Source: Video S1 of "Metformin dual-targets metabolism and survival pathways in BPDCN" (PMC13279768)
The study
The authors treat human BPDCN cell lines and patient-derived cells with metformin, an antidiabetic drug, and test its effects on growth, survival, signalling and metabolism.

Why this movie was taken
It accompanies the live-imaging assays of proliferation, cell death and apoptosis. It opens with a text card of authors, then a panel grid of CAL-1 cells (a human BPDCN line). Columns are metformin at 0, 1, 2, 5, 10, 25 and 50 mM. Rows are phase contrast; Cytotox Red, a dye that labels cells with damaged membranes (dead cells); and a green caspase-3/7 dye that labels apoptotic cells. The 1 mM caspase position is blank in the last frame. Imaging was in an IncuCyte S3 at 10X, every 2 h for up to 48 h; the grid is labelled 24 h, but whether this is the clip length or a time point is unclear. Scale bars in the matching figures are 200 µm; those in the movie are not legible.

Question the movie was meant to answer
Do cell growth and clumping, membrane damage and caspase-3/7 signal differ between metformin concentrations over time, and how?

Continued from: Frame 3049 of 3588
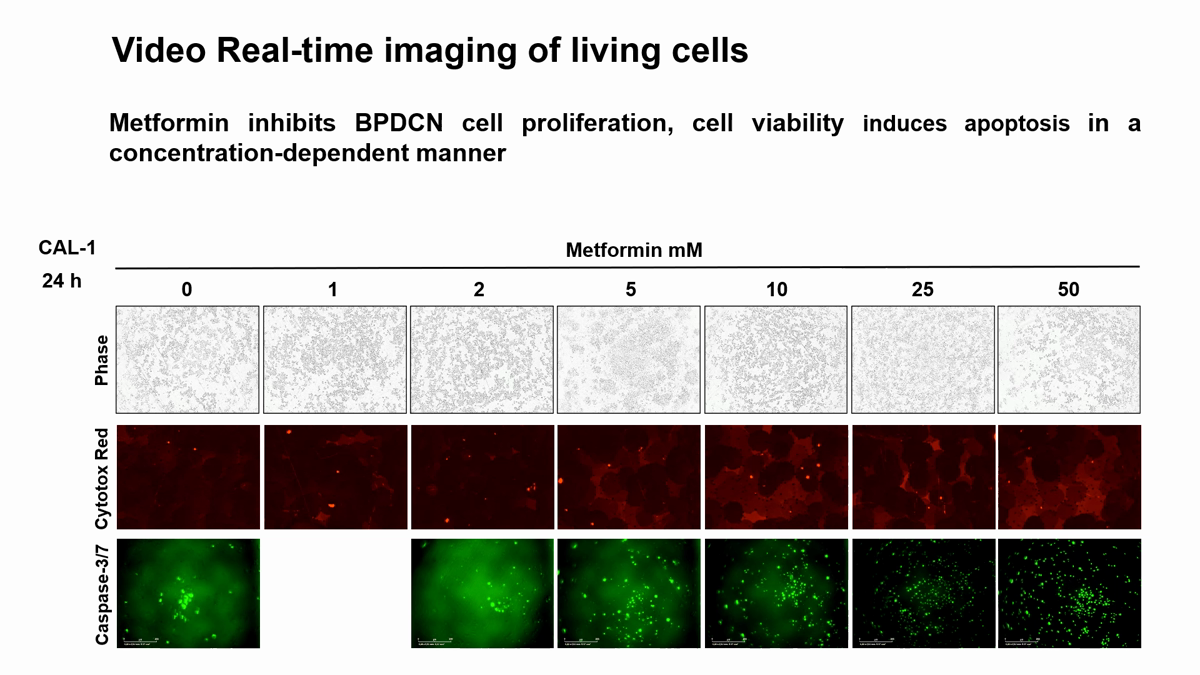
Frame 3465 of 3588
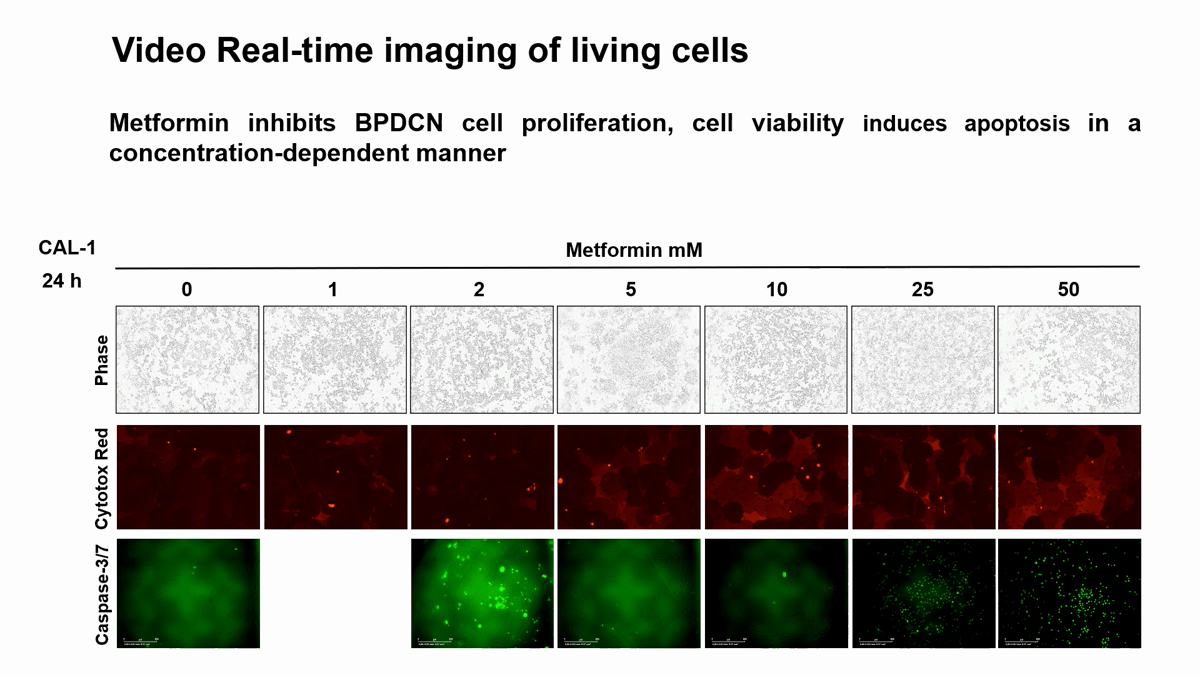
CAL-1 cells at 2 mM metformin enter the execution phase of apoptosis late: caspase-3/7-positive cells stay near thirty-five for much of this interval and then climb to about sixty, some forming larger bright patches that are probably apoptotic cells held together in clumps. Untreated cells never leave twenty-five to thirty, so 2 mM is a weak and delayed effect rather than none.

Cells at 5 mM keep adding positives, from about seventy to 105, and those at 10 mM rise from about 105 to 150 before levelling off. The labelled spots at 10 mM then become finer and dimmer, as at 25 and 50 mM, consistent with nuclear condensation, breakup or dye loss. Higher doses thus reach their plateau sooner, and 10 mM ends with about as many positives as 25 and 50 mM.

The labelled cells then vanish at 0 mM, and later at 5 and 10 mM, as the opening haze returns: opening images again, not recovery. Untreated cells reached this point with under thirty positives, mostly central. If the clips span equal times, that endpoint comparison supports metformin-induced apoptosis, although cell numbers differ and 1 mM is missing.

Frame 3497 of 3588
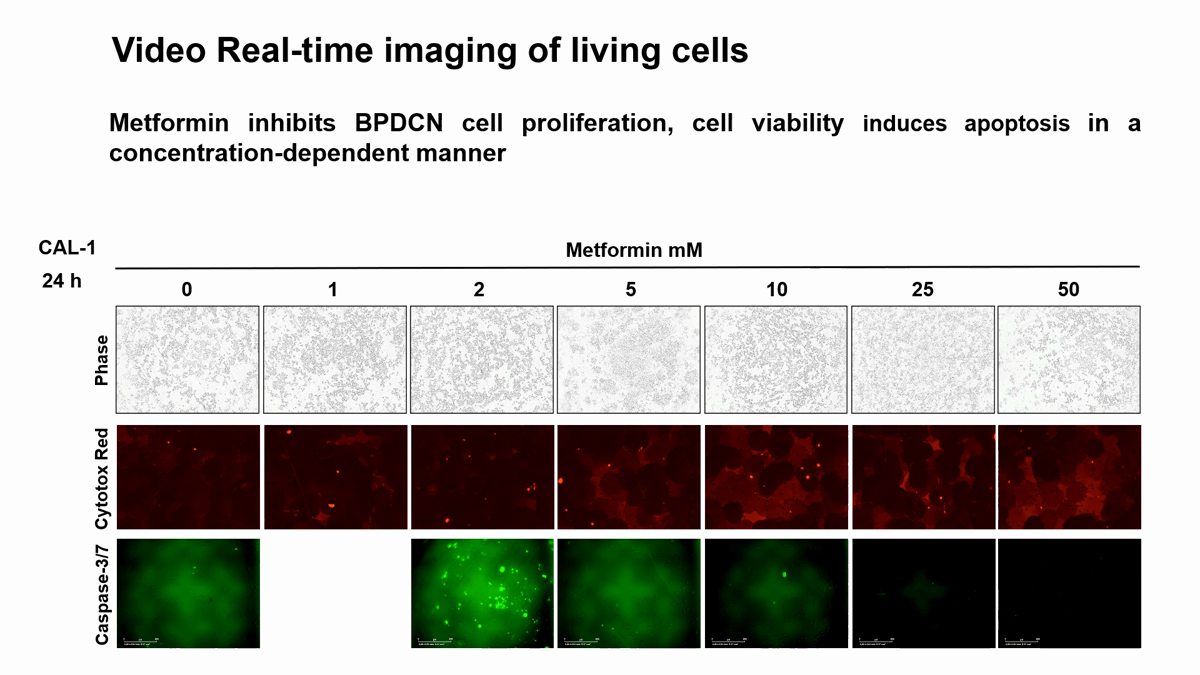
The CAL-1 cells show no new biological response here: labelled cells vanish at once at 25 mM and then at 50 mM metformin as each caspase-3/7 panel returns to its nearly dark opening image. Cleaved dye bound to DNA would not leave hundreds of cells together, so these are clip resets, not recovery.

The return is still useful, because each well becomes its own baseline. Almost no cells at these doses had crossed into the execution phase when their clips began, yet each ended with well over a hundred positives, concentrated centrally at 25 mM and more widely spread at 50 mM. Pre-existing death therefore cannot explain that signal, which supports metformin-induced apoptosis, although high-dose stress may not be specific to complex I.

The 2 mM cells keep several dozen positives without visible change. The opening haze weakens from 5 to 50 mM, possibly through different display scaling, so counts of dim cells may not compare evenly between doses.

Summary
CAL-1 cells are leukaemic plasmacytoid dendritic cells that grow in suspension. In other cells, millimolar metformin limits mitochondrial complex I and lowers ATP supply (PMC8231127); this movie does not measure metabolism. Frames 257–1985 show only text and a scheme. At 2129 the cells are dispersed and mostly intact at every dose, sparsest at 0 and 50 mM. The panels then play one after another as short series of images, phase contrast first, then Cytotox Red, then caspase-3/7, and most return to their opening image at the end. By 2529, untreated cells have fused into an aggregate nearly filling the field; clumps are smaller at each higher dose, only small groups form at 10–25 mM, and 50 mM cells stay sparse and pale. Membrane failure appears from 2537 to 2785, about sixty positive cells untreated and 215–300 at 10–50 mM. Caspase-3/7-positive cells appear from 2605, stay under about thirty untreated, and reach about 150–190 at 10–50 mM. Labelled spots later shrink and dim at these doses, suggesting nuclear breakup. Sudden losses are returns to opening images, not recovery. The frames carry no experimental clock.

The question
Yes, all three readouts differ with dose. Each panel in a row steps at the same pace through nearly the same number of images, so wells can be compared at equal places despite staggered starts. Clumping falls steadily from 0 to 50 mM (2129–2569), consistent with slowed growth or adhesion; the untreated well began sparse, so seeding does not explain its lead, but divisions were not counted. Cytotox Red-positive cells end at about 60, 60, 105, 160, 275, 220 and 255 at 0, 1, 2, 5, 10, 25 and 50 mM, and the rise comes earlier with dose (2537–2785). Caspase-3/7-positive cells end near 30, 60, 105, 145, 135 and 160 at 0, 2, 5, 10, 25 and 50 mM; 50 mM plateaus within about six images, 10 mM takes nearly twenty, and 2 mM rises only at the end (2605–3465). Counts are approximate: panels are small, display scaling differs, crowded cells may merge, cell numbers differ, there are no replicates, and 1 mM caspase data are missing. Rates in hours cannot be given, because the clip length is not stated.

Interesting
1. Dose changes when cells die more than how many finally do. Cytotox Red-positive cells jump to about 240 by the second image after the haze clears at 50 mM, while 10 mM cells climb steadily to a similar total (2533–2785). Cells at 10 mM may survive until a reserve such as glucose runs out: in other cancer cells metformin slows growth in glucose but kills when glucose is withdrawn (PMC4017650). Confidence is high for the timing, low for the cause. Refresh glucose during treatment and follow ATP with a sensor, with an osmolality-matched control at 50 mM.

2. Caspase activity and membrane failure reach half of their maximum at similar fractions of their clips: about 15 and 19% at 50 mM, 20 and 23% at 25 mM, 40 and 35% at 10 mM, and a third for both at 5 mM (2515–3361). Rupture may closely follow apoptosis, or two routes may run in parallel. This assumes both clips span the same time, so confidence is low to moderate. Image both dyes in the same cells every few minutes, with and without a caspase inhibitor.

3. Caspase-positive cells gather centrally even without metformin (2641–2809, 3049), and untreated cells form a field-filling aggregate. Crowding may promote apoptosis, or settling may simply carry dying cells there. The pattern is clear, its cause uncertain. Vary seeding density and track cells in wells imaged edge to edge, with confocal sections through the clumps.

